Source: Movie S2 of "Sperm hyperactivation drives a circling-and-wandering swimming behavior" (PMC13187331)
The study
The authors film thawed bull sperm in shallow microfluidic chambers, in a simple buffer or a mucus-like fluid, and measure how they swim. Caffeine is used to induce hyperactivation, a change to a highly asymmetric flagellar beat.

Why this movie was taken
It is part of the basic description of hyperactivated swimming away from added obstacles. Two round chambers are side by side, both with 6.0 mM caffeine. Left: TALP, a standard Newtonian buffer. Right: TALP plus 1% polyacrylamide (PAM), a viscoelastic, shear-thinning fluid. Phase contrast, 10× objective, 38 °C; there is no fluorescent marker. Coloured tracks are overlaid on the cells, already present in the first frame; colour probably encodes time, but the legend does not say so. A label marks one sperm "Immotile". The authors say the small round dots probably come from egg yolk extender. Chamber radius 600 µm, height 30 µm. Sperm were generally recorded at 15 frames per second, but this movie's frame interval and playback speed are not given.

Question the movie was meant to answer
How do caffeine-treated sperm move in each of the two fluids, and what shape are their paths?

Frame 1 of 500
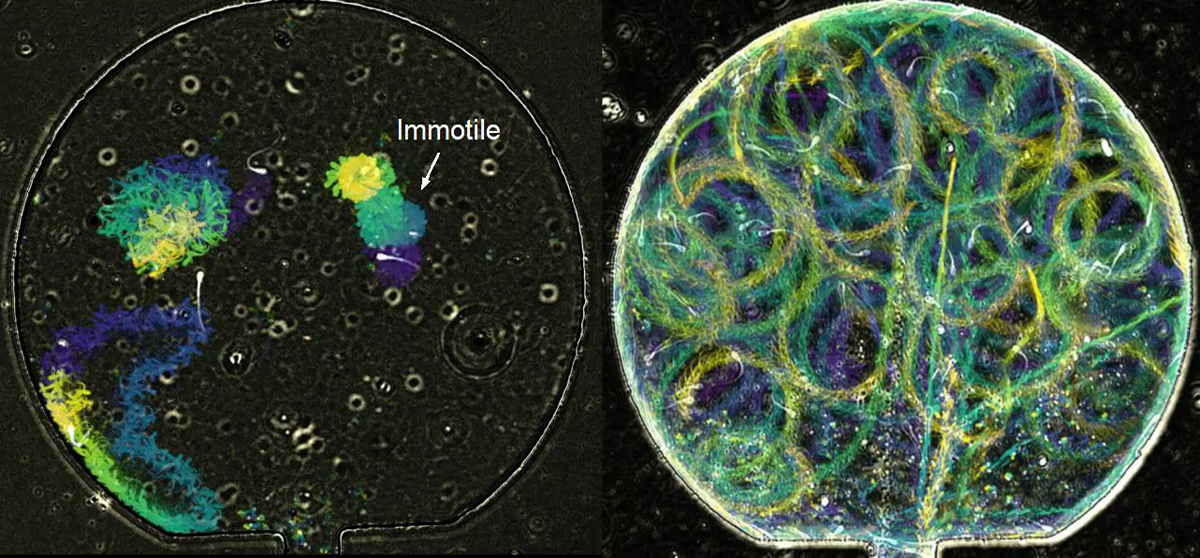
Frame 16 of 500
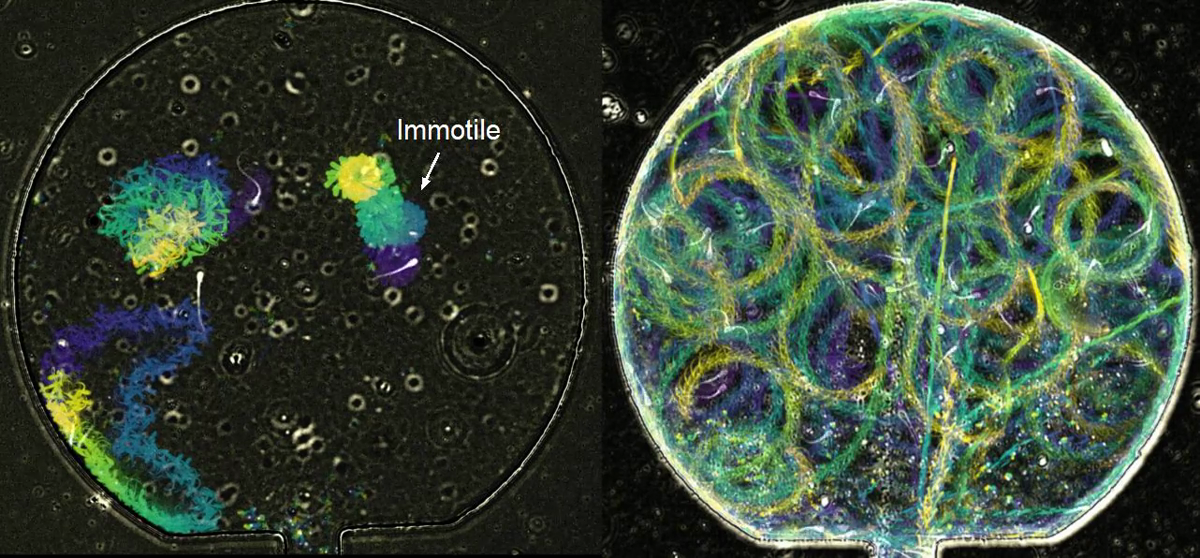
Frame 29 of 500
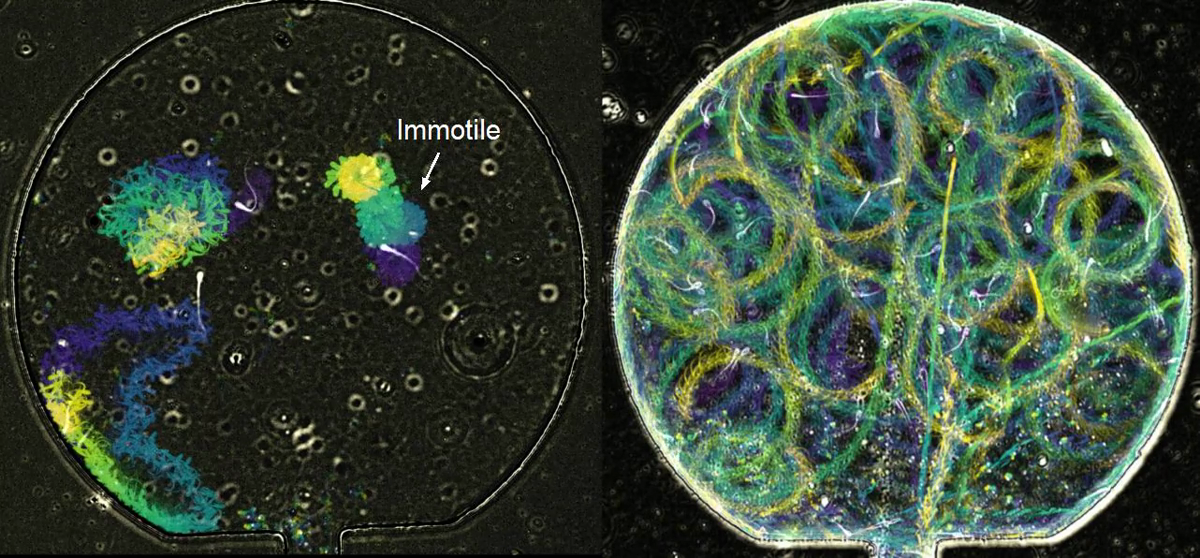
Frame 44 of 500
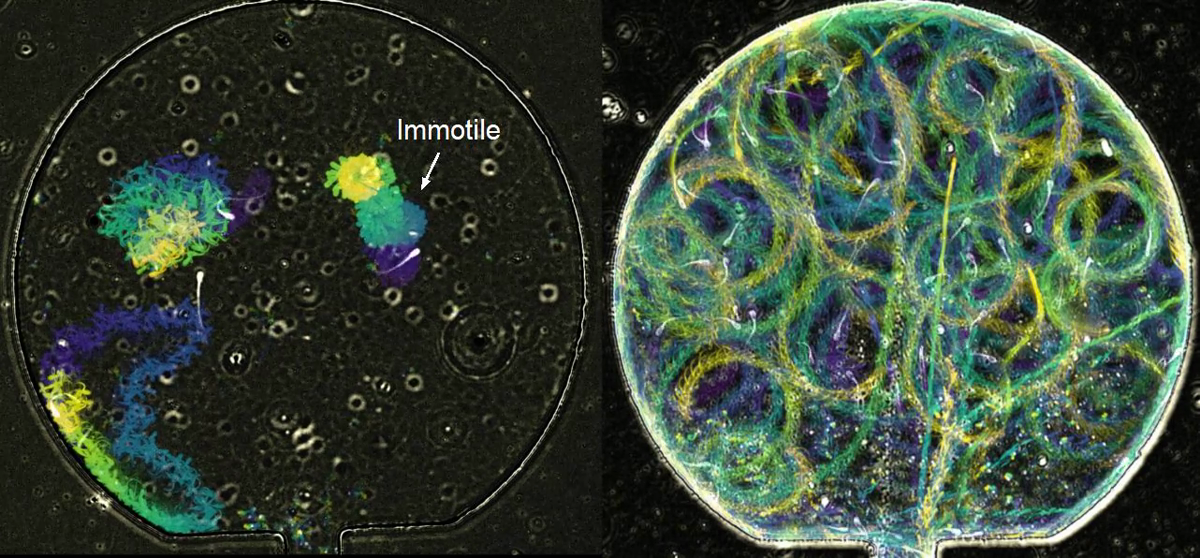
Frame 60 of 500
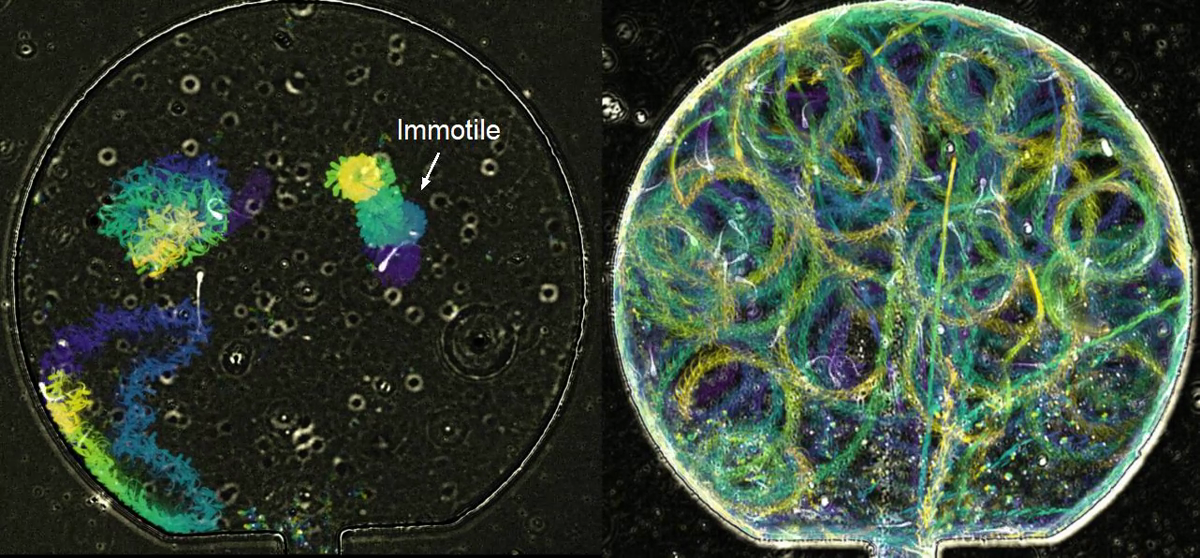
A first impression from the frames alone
Shared counterclockwise handedness in both fluids, with a persistent clockwise minority. Seen: most clearly curved PAM paths turn counterclockwise (about six in seven by my earlier count), one cell makes two counterclockwise laps (frames 109-351), and the TALP pivoting cell also turns counterclockwise throughout. One PAM cell closes a full clockwise circle (about frames 180-297), and most clockwise cells look dimmer. Inference: the flagellum may have an intrinsic chirality that the fluid turns into either a pivot or an arc, with the sign seen depending on which chamber face, or which side of the head, the cell swims against. The background describes an asymmetric beat but no population-wide handedness.

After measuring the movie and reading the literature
Sperm turning direction goes with focus
In mucus-like fluid most bull sperm circle counterclockwise, and in this movie the few that circle clockwise mostly look out of focus, as if they were swimming at another depth, perhaps on the opposite face of the chamber.

Two things first. Depth cannot be measured here, so chamber face is an inference. And 'both fluids' fails: in plain buffer only 1 of 3 cells keeps a fixed turning sense, and it is the one labelled 'Immotile'.

In the mucus-like polymer sperm stop rolling and swim in circles. Tracking heads after removing the overlay confirms the majority: 43 of 50 and 46 of 52 curved segments are counterclockwise in two sensitive detectors. A bright-head detector gives 63 of 64, because it loses dim clockwise cells. The clockwise full circle is real, -377 degrees over frames 199-305.

The majority is not new. The paper reports 85% counterclockwise for pillar-trapped sperm, and more than 74% of bull sperm within a micrometre of glass were known to go counterclockwise.

The part not found in print is that clockwise cells tend to look out of focus. Clockwise heads are less sharp, 27-40 against 39-56, while speed, turning rate and background are alike. I scored 32 randomly rotated and flipped segments by appearance before seeing their sense. Of 10 with hollow heads and doubled outlines, 8 were clockwise; of 19 solid ones, 2 were; 3 ambiguous ones were all clockwise. The four exceptions are weakly curved; beyond 100 degrees of turning it is 6 of 6 against 0 of 10. But looser selection also gives exceptions (3 of 11 dim segments counterclockwise), and peak brightness overlaps for 2 of 6 clockwise tracks. About six clockwise cells are involved.

A simple reading is geometric: one handedness relative to the wall looks counterclockwise on one face and clockwise on the other. In S7 a cell labelled CW is dark and hollow, then CCW and bright after the labelled roll. Its contrast already changes near the pillar, as a second clockwise cell's does, so this is suggestive only. In S6 the bright signal is nearly all counterclockwise, yet several dark traces are too. The paper's Fig 2b shows one cell resuming the same rotation sign after each wandering bout, as a stable handedness would give; that says nothing about focus.

The authors' account, a roll in place, also flips the sense and is not excluded.

Verdict: the bias is real and already reported. The face idea is partly supported, by an association in one chamber with few clockwise cells. Refocusing on each face would settle it.

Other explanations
1. Side of head or beat that faces up, with no depth change; rolling in place flips the sense (authors; eLife 2021). For: S7 and Fig 4b show rolling at the switch. Against: does not by itself predict the focus link, unless a flipped head looks hollow. The doubled tail argues for blur, not proof. 0.25. A roll during transfer between faces would give both.
2. Detection or overlay artefact: inflates the bias (63:1 v 43:7), but local background is equal (102 v 101) and appearance scored by eye also splits. 0.05.
3. Two kinds of cell, e.g. abnormal heads turning CW: speed and turn rate alike; one S7 cell switches. 0.1.
4. Mirrored panel: could swap the absolute sign, not the split.

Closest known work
Nearest: PMC4667638 (passages opened): more than 74% of bull sperm within 1 um of a surface go CCW seen from below (n=170), attributed to flagellar wave handedness and bend asymmetry. Same species and majority; raw semen, no PAM or caffeine, one surface.
PMC13187331 (source, opened): same CCW fraction at pillars, rolling flips sense, no depth analysis found.
PMC8387022 (passages opened): non-rolling bull sperm circle in 1% PAM; infrequent rolling swaps CW and CCW; tethered cells rotate. No focus link in passages read.
Left as new: only the association of CW sense with the hollow, blurred look.

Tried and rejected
Bright-only tracking as a fair count (63:1) loses dim CW cells. Overlay colour as cause of dimness: background equal. TALP wanderers as evidence of fixed handedness: no net sense. S3 later bout and top panel: unreadable. My first wording, 'near-complete split', withdrawn: looser selection and the appearance test give exceptions both ways. One search for opposite sense at upper and lower chamber surfaces found nothing for mammalian sperm, which is weak evidence of absence.

